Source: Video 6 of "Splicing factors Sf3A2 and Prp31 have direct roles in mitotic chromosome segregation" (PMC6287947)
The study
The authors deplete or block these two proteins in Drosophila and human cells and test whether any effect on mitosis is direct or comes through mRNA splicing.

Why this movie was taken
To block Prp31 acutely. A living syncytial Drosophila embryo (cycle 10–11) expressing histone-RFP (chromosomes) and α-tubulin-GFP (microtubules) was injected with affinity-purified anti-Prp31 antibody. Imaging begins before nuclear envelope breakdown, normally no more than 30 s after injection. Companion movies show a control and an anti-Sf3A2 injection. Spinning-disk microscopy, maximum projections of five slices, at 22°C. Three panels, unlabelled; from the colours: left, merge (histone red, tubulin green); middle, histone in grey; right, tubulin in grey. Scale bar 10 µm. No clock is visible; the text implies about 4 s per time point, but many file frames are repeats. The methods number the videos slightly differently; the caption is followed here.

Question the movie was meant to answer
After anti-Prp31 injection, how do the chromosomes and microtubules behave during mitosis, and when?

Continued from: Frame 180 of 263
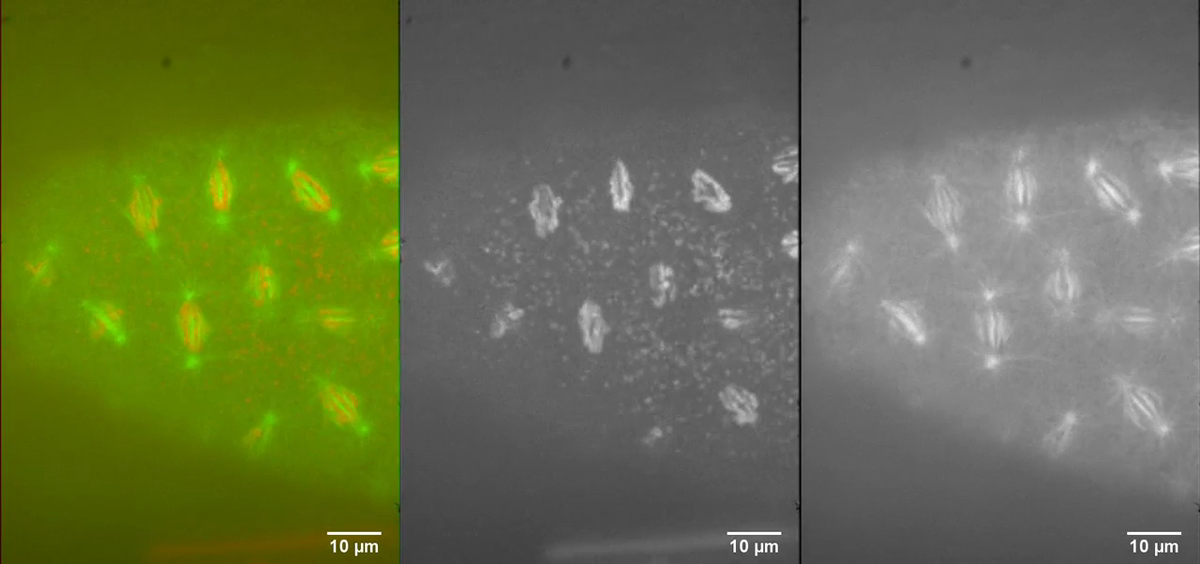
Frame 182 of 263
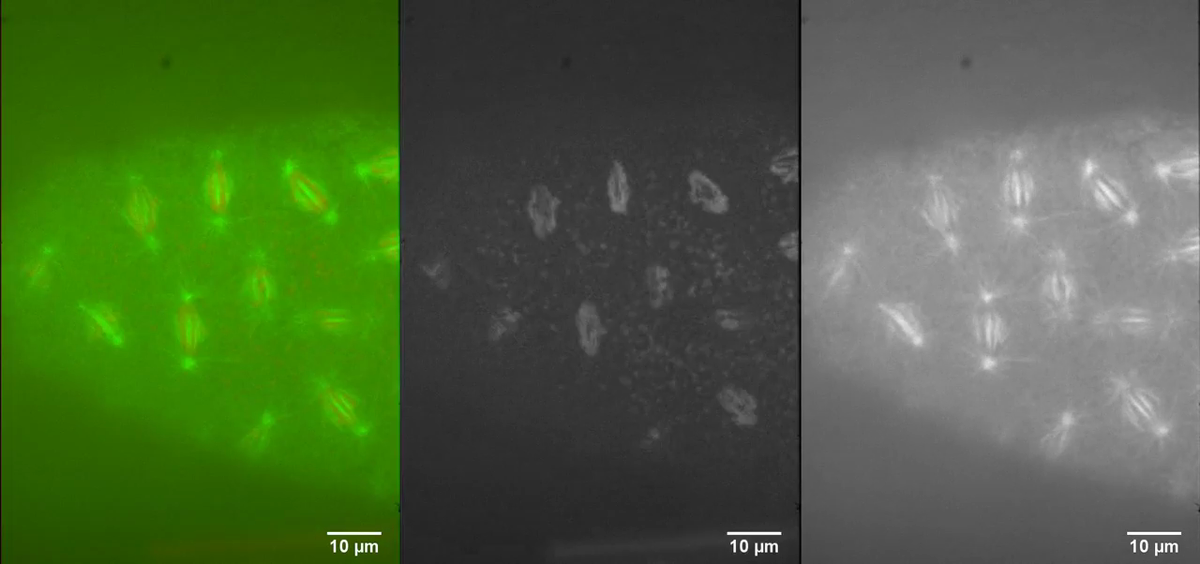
The nuclei have not moved visibly further through mitosis in this short interval. Their chromosomes stay drawn out along the pole-to-pole axis as the same ragged loops and paired strands, and no nucleus has two sister groups moving apart. Histone-RFP weakens in chromosomes, cytoplasmic specks and background together, as in the earlier acquisition lapses, so the chromatin is not decondensing or losing histones.

The spindles keep their two poles, lengthwise bundles and long astral fibres, and the central spindle's centrosomes still stand off from its ends. α-tubulin-GFP is essentially unchanged in spindles and cytoplasm, so no step of growth or breakdown occurs here.

An attempted anaphase under anti-Prp31 remains the better reading, because so many chromosome masses elongated together while spindle bodies faded. Microtubules stretching misattached chromosomes during a continued arrest could still look similar. Spindle breakdown, or chromatin decondensing inside new nuclei, would support exit.

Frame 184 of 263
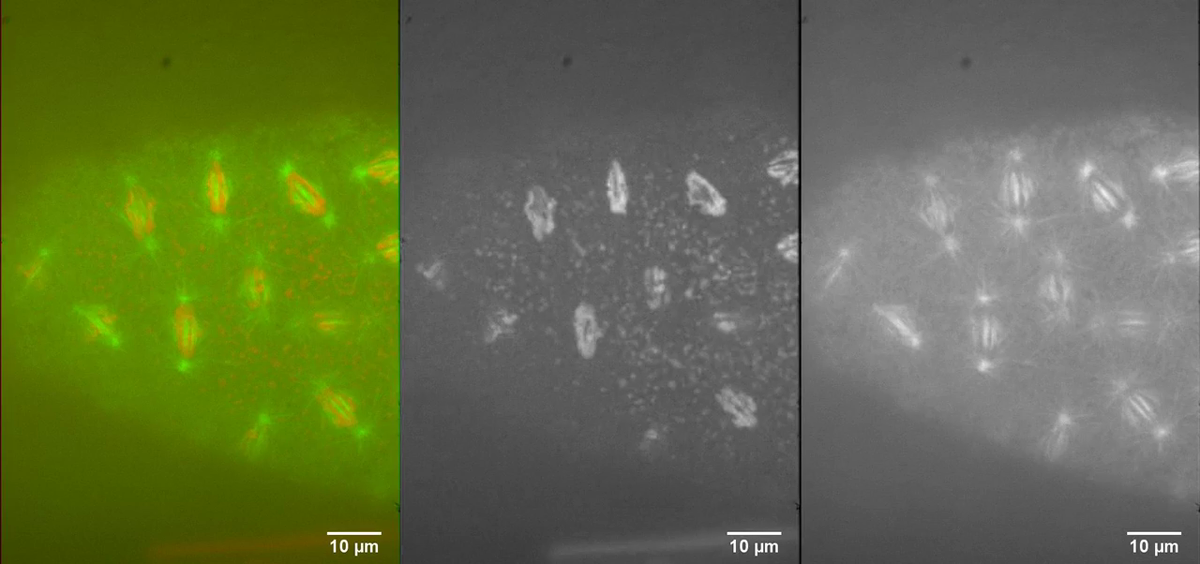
The nuclei have not progressed visibly: their chromosomes are still condensed and stretched along the spindles, without parting into two sister groups. Histone-RFP recovers in chromosomes, cytoplasmic specks and background together, so the chromatin persisted through the acquisition lapse. The same loops and paired strands reappear with nearly unchanged outlines, and in most nuclei they are hardly longer than before it, so the stretching is levelling off. Several have chromatin along their sides and a paler middle, as if chromosome arms were drawn out along the outside of the microtubule bundles; that is a guess, because the projection flattens depth.

The spindles keep their poles, lengthwise bundles and astral fibres. α-tubulin-GFP falls by a few per cent in spindles and cytoplasm alike, so this alone does not show microtubules breaking down.

Chromosomes that hold this elongated shape probably remain under microtubule tension. A stalled anaphase under anti-Prp31 fits best, since in the mock-injected embryo chromosomes this stretched go on to part within roughly half a minute. There is no dense midzone or chromatin decondensation yet to show exit.

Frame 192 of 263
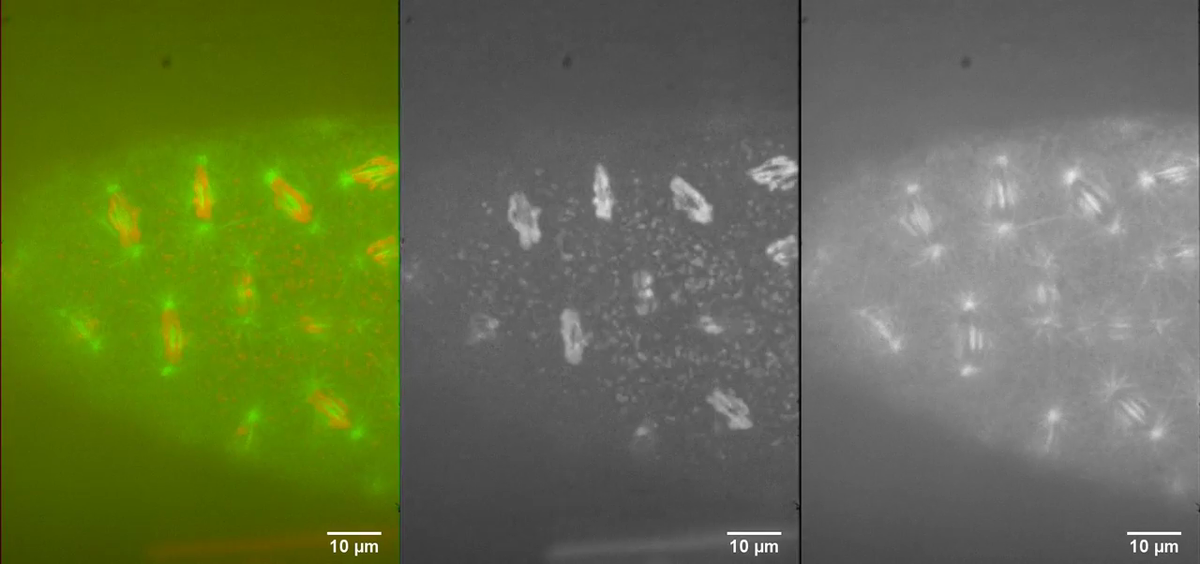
The nuclei now look as if they are leaving mitosis, and their chromosomes are still unsegregated. Spindle microtubules are being lost selectively near the poles: in the central spindle and its neighbour toward the upper flank, α-tubulin-GFP thins into short, parallel bars at the equator, leaving paler gaps before the bright centrosomes. The distance between centrosomes stays near 12–13 µm, so the bundles are shrinking back or detaching rather than the poles moving apart. Spindles of the mock-injected embryo lengthen to about 17–19 µm during anaphase; that elongation is missing here. Astral fibres persist around many poles.

Loss of kinetochore fibres with survival of overlapping interpolar bundles would produce this, as in normal anaphase and telophase when Cdk1 activity falls; the control spindles pass through a similar equatorial-bar stage, but between separated chromosome groups. Focus may contribute as the embryo rolls, but the asters and bars stay sharp in the same spindles.

Histone-RFP still marks elongated masses running along the spindle axis. Some loops are filling in and smoothing, but no nucleus has two sister groups, and decondensation is not yet clear.

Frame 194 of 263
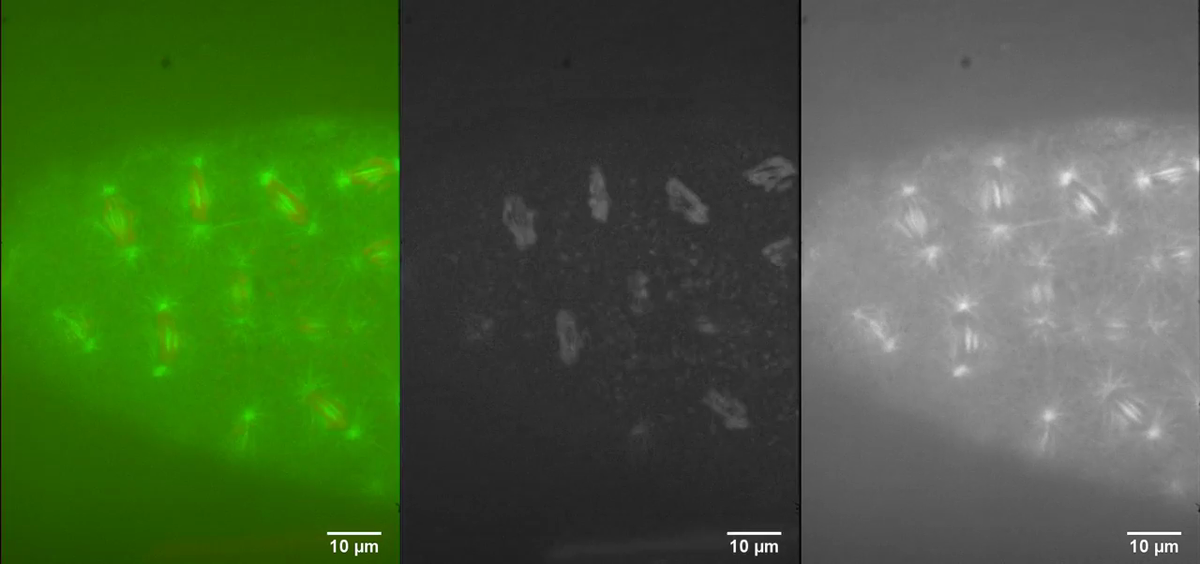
The nuclei have not visibly moved further through mitosis in this short interval, and their chromosomes are still unsegregated. The same elongated loops and ragged masses lie along the spindles, none parted into two sister groups. Histone-RFP weakens in chromosomes, cytoplasmic specks and background together, another acquisition lapse, so the softer chromatin outlines cannot be read as decondensation.

The spindles keep their short, parallel equatorial bars, with bright centrosomes standing apart from them and astral fibres around many poles. α-tubulin-GFP does not change appreciably in spindles or cytoplasm. The paler gaps near the poles of the central spindle therefore persist under steady detection, while its bars and centrosomes remain sharp, which modestly supports a real loss or detachment of microtubules there.

That still fits mitotic exit beginning without segregation under anti-Prp31, but detached centrosomes alone could leave similar gaps during arrest. Nuclei re-forming around undivided chromatin would decide it.

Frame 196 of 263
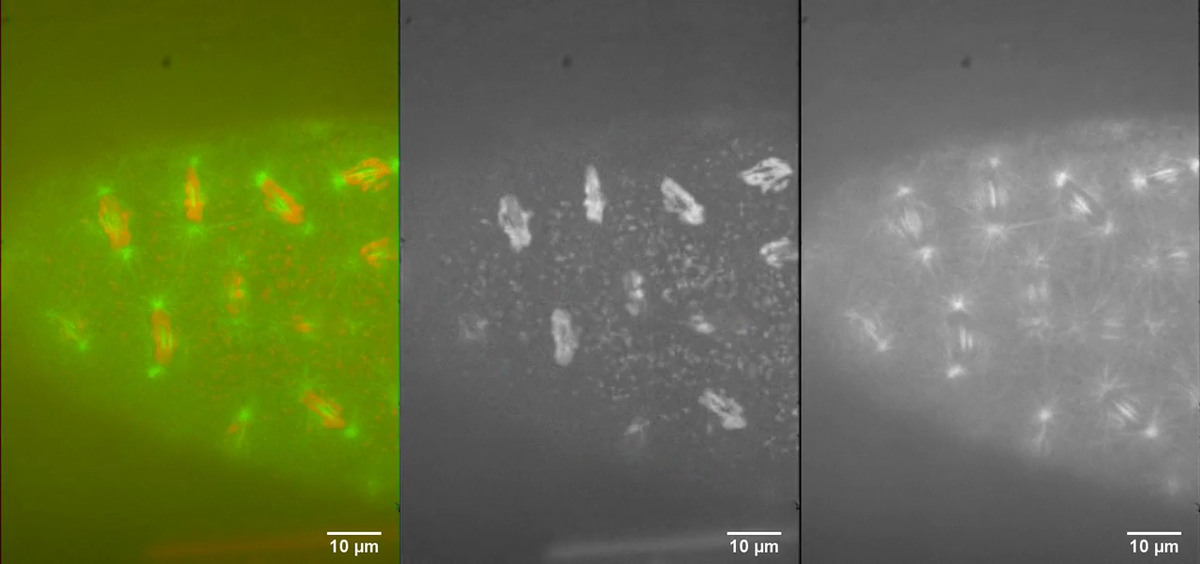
The nuclei have not advanced visibly, and their chromosomes remain condensed and undivided. Histone-RFP recovers in chromosomes and cytoplasmic specks together, and the same elongated masses return with distinct strands and edges. The softer outlines during the lapse were therefore not decondensation, and no nucleus is yet re-forming.

In the central spindle, chromatin reaches beyond both ends of the short equatorial α-tubulin-GFP bars, into the paler gaps before the centrosomes. It is filled in at both ends and joined by strands along its sides. Chromosomes pulled toward both poles but still bridged would look like this, which favours a failed anaphase over a passive hold. Arms of misattached chromosomes spread along the spindle could look similar, and without a kinetochore marker I cannot tell.

α-tubulin-GFP is steady in the cytoplasm, and the bars, bright poles and asters keep their places, although the bars in several spindles continue their slow weakening. That leaves exit under anti-Prp31 likely but unproven.

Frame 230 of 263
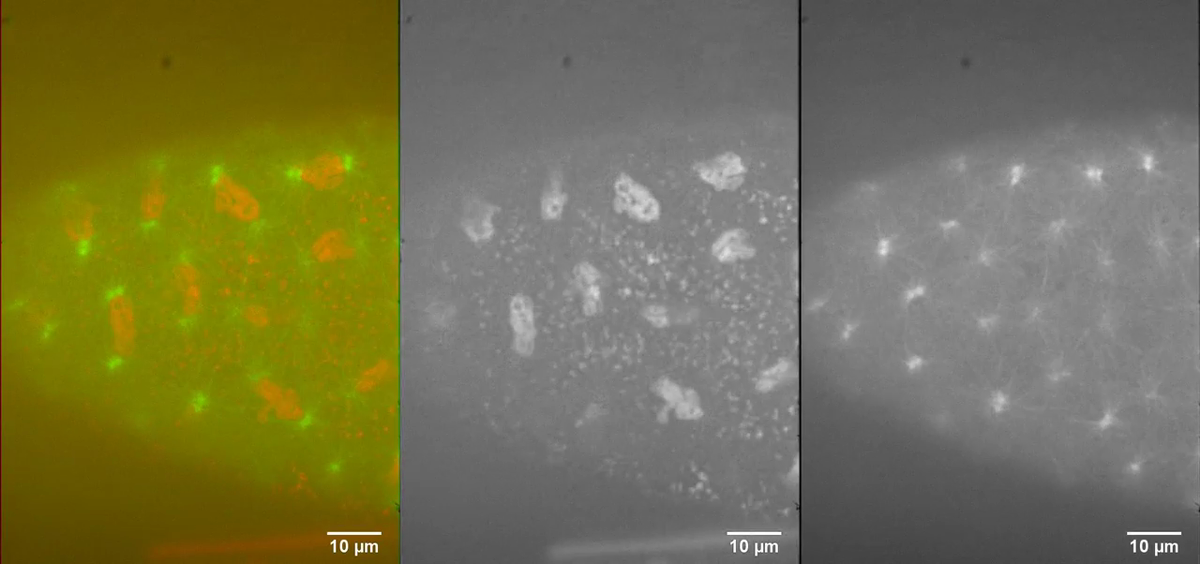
The nuclei are now leaving mitosis with their chromosomes undivided, the outcome earlier notes left unproven. The α-tubulin-GFP bars between the poles weaken steadily through frames 196–216 and are gone across most of the field by about 220, while the asters stay sharp, so neither focus nor general microtubule loss explains it. No midzone remains between daughters, because there are none: each pair of poles still flanks a single chromatin mass, about as long as it was when the bars began to go, and the centrosomes did not move apart.

As the bars go, histone-RFP masses broaden and smooth, and several strands merge into lobed bodies with rounded dark holes. Partial decondensation probably underlies this, although rising background softens some edges. α-tubulin-GFP shows no clear dark nuclear space, so envelope re-formation is unproven.

Several poles become short bars or doublets, probably centrosomes splitting as they normally do late in mitosis. Falling Cdk1 activity would explain all three changes. Anti-Prp31 therefore appears to delay mitosis and prevent segregation without blocking exit or the centrosome cycle.

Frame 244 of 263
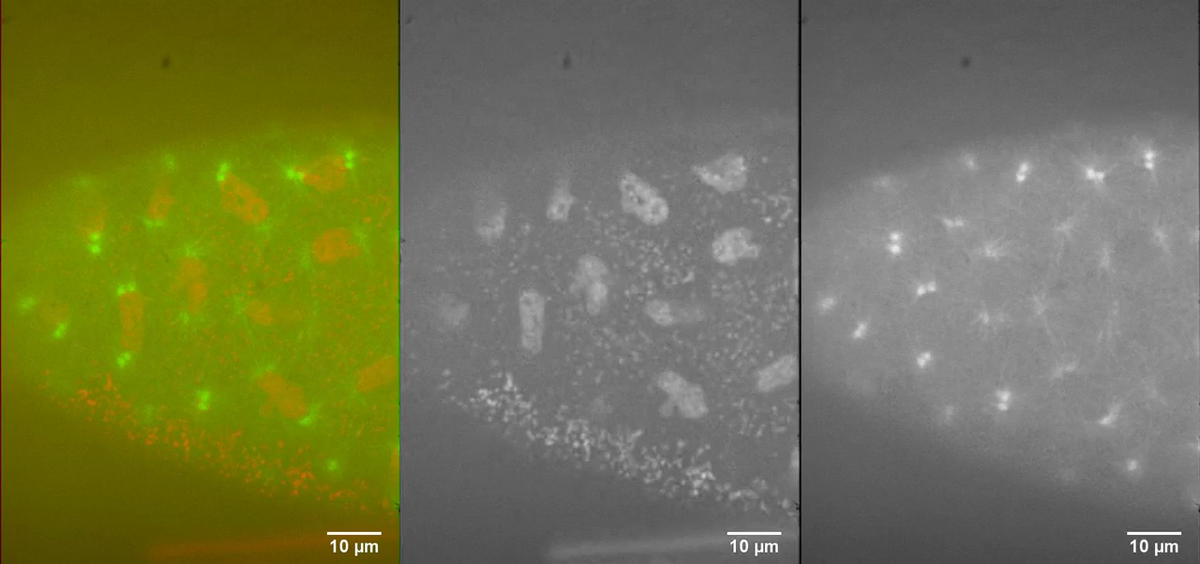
The nuclei keep moving toward interphase without dividing, and the centrosome cycle now runs visibly ahead of segregation. At many poles the bars and close doublets resolve into two distinct α-tubulin-GFP dots. Around the elongated nucleus near the embryo's pole both ends carry a pair, so one undivided chromatin mass has about four centrosomes. This strengthens the earlier reading of splitting and fits falling Cdk1 activity with separase active at centrosomes, though neither is reported here.

Histone-RFP masses fill in slowly and become more even: dark holes shrink and strands blur, consistent with continuing decondensation, although overall dimming contributes. Tubulin is still not clearly excluded from them, so envelope re-formation remains unproven.

Cytoplasmic specks gather along one flank and spread toward the embryo's pole, while nuclei near that pole shift inward more than interior ones. That uneven movement could come from cortical contraction and cytoplasmic flow, although in other work such flows are strong in cycles 4–6 and much smaller from cycle 7 onward (PMC10645513). Rolling that brings more specks into the imaged slices is at least as likely.

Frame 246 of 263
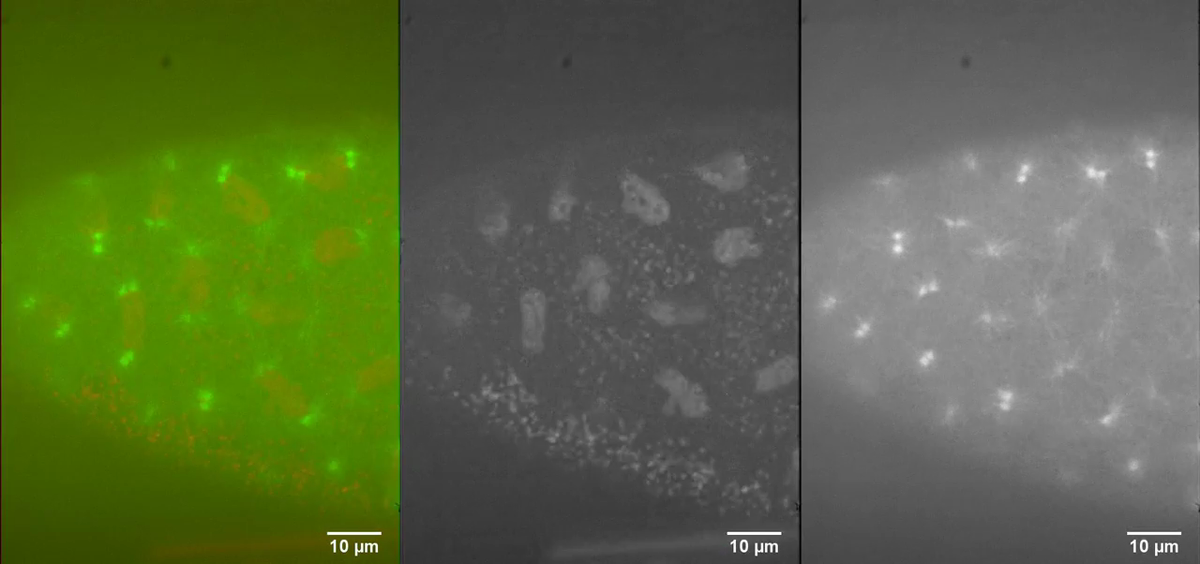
The nuclei have not advanced visibly through mitotic exit; each chromatin mass is still undivided between its separated centrosome pairs. Histone-RFP weakens in chromatin, cytoplasmic specks and background together, another acquisition lapse, so it shows neither further decondensation nor histone loss. The outlines persist, including the lobed masses and the rounded holes in a nucleus near the upper flank.

The centrosome doublets and their short asters keep their spacing, and no new spindle is forming between them. α-tubulin-GFP is unchanged in centrosomes and cytoplasm alike, so asters are neither growing nor breaking down at this moment. No clear tubulin-free space surrounds the chromatin, leaving envelope re-formation unproven.

Nuclei and specks near the embryo's pole creep slightly inward while interior nuclei barely move, from weak flow or continued rolling. The duplicated-looking poles around unsegregated chromatin therefore persist under anti-Prp31.

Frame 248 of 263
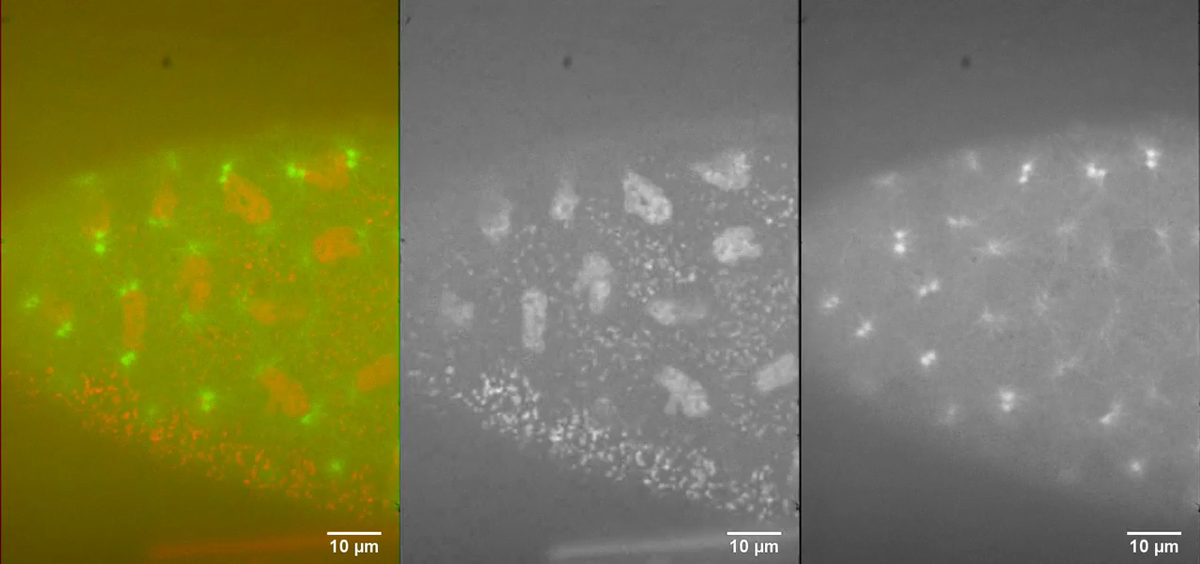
The nuclei have not moved visibly further through mitotic exit, and each chromatin mass remains undivided between its centrosome pairs. Histone-RFP recovers in chromatin, cytoplasmic specks and background together, so the previous dimming was a detection lapse and the histones never left.

The recovered signal shows chromatin that is fairly even and finely grained rather than stranded, with lobed edges and a few small holes surviving in the nucleus near the upper flank. This fits partial decondensation already reached, not a new step. The irregular outlines suggest that the masses have not rounded up as normal interphase nuclei do. One nucleus at the embryo's interior side is faintly paler in α-tubulin-GFP than its surroundings, but too weakly to count as clear exclusion, so envelope re-formation remains unproven.

The centrosome doublets and short asters keep their spacing, and their α-tubulin-GFP is steady, giving no evidence of microtubule loss. Poles near the embryo's tip creep slightly inward, from weak flow or rolling. Under anti-Prp31, the failed segregation is therefore not being corrected late.

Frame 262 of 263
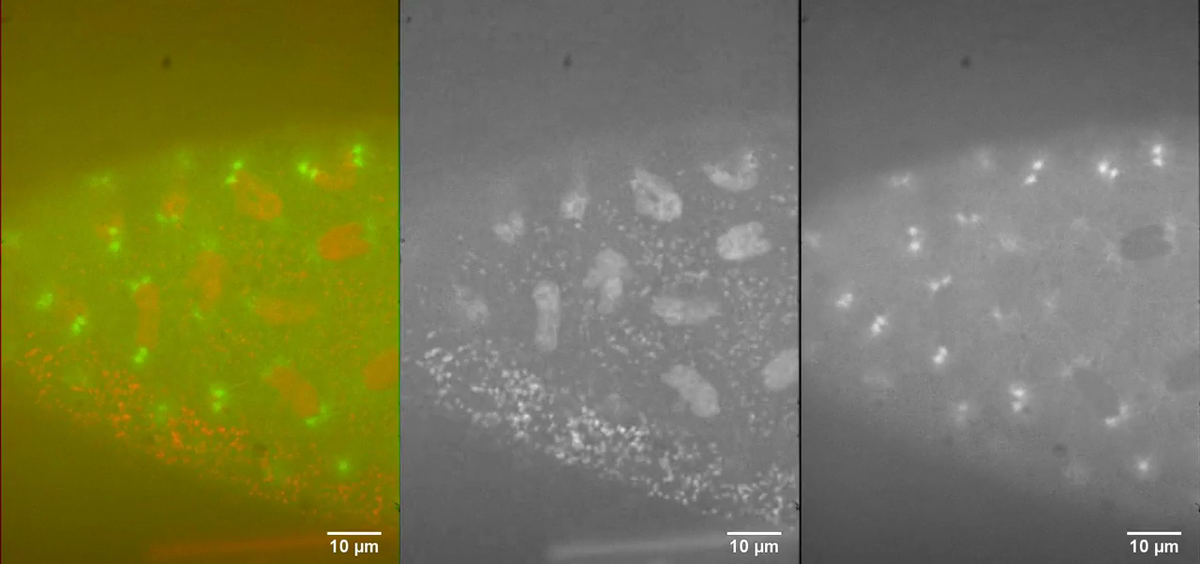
The nuclei are re-forming envelopes around undivided chromatin, which completes mitotic exit without segregation. α-tubulin-GFP becomes excluded from the chromatin of at least three nuclei away from the embryo's pole, faintly at first from about frame 250 and clearly by now. Each dark space matches one whole histone-RFP mass, so these are single, probably polyploid nuclei. Exclusion implies a working barrier and supports the envelope re-formation that I had left unproven. The elongated nucleus near the pole shows no clear exclusion, because it is either later or blurred by out-of-focus tubulin.

Astral fibres shorten or fade around interior centrosomes, while the bright doublets persist. Histone-RFP is smoother and some lobes fill in, fitting further decondensation, though outlines stay irregular.

Under anti-Prp31, the nuclei therefore built bipolar spindles, gathered their chromosomes at ragged equators, delayed, stretched them without separating sisters, then exited undivided with centrosomes already split. All this took about 8.4 minutes from tubulin entry. The mock-injected companion embryo separates its sisters in under four minutes, so injection and imaging alone do not explain the failure. So fast a failure, in embryos with little transcription, favours a direct mitotic role; it does not by itself show that the antibody hit only Prp31.

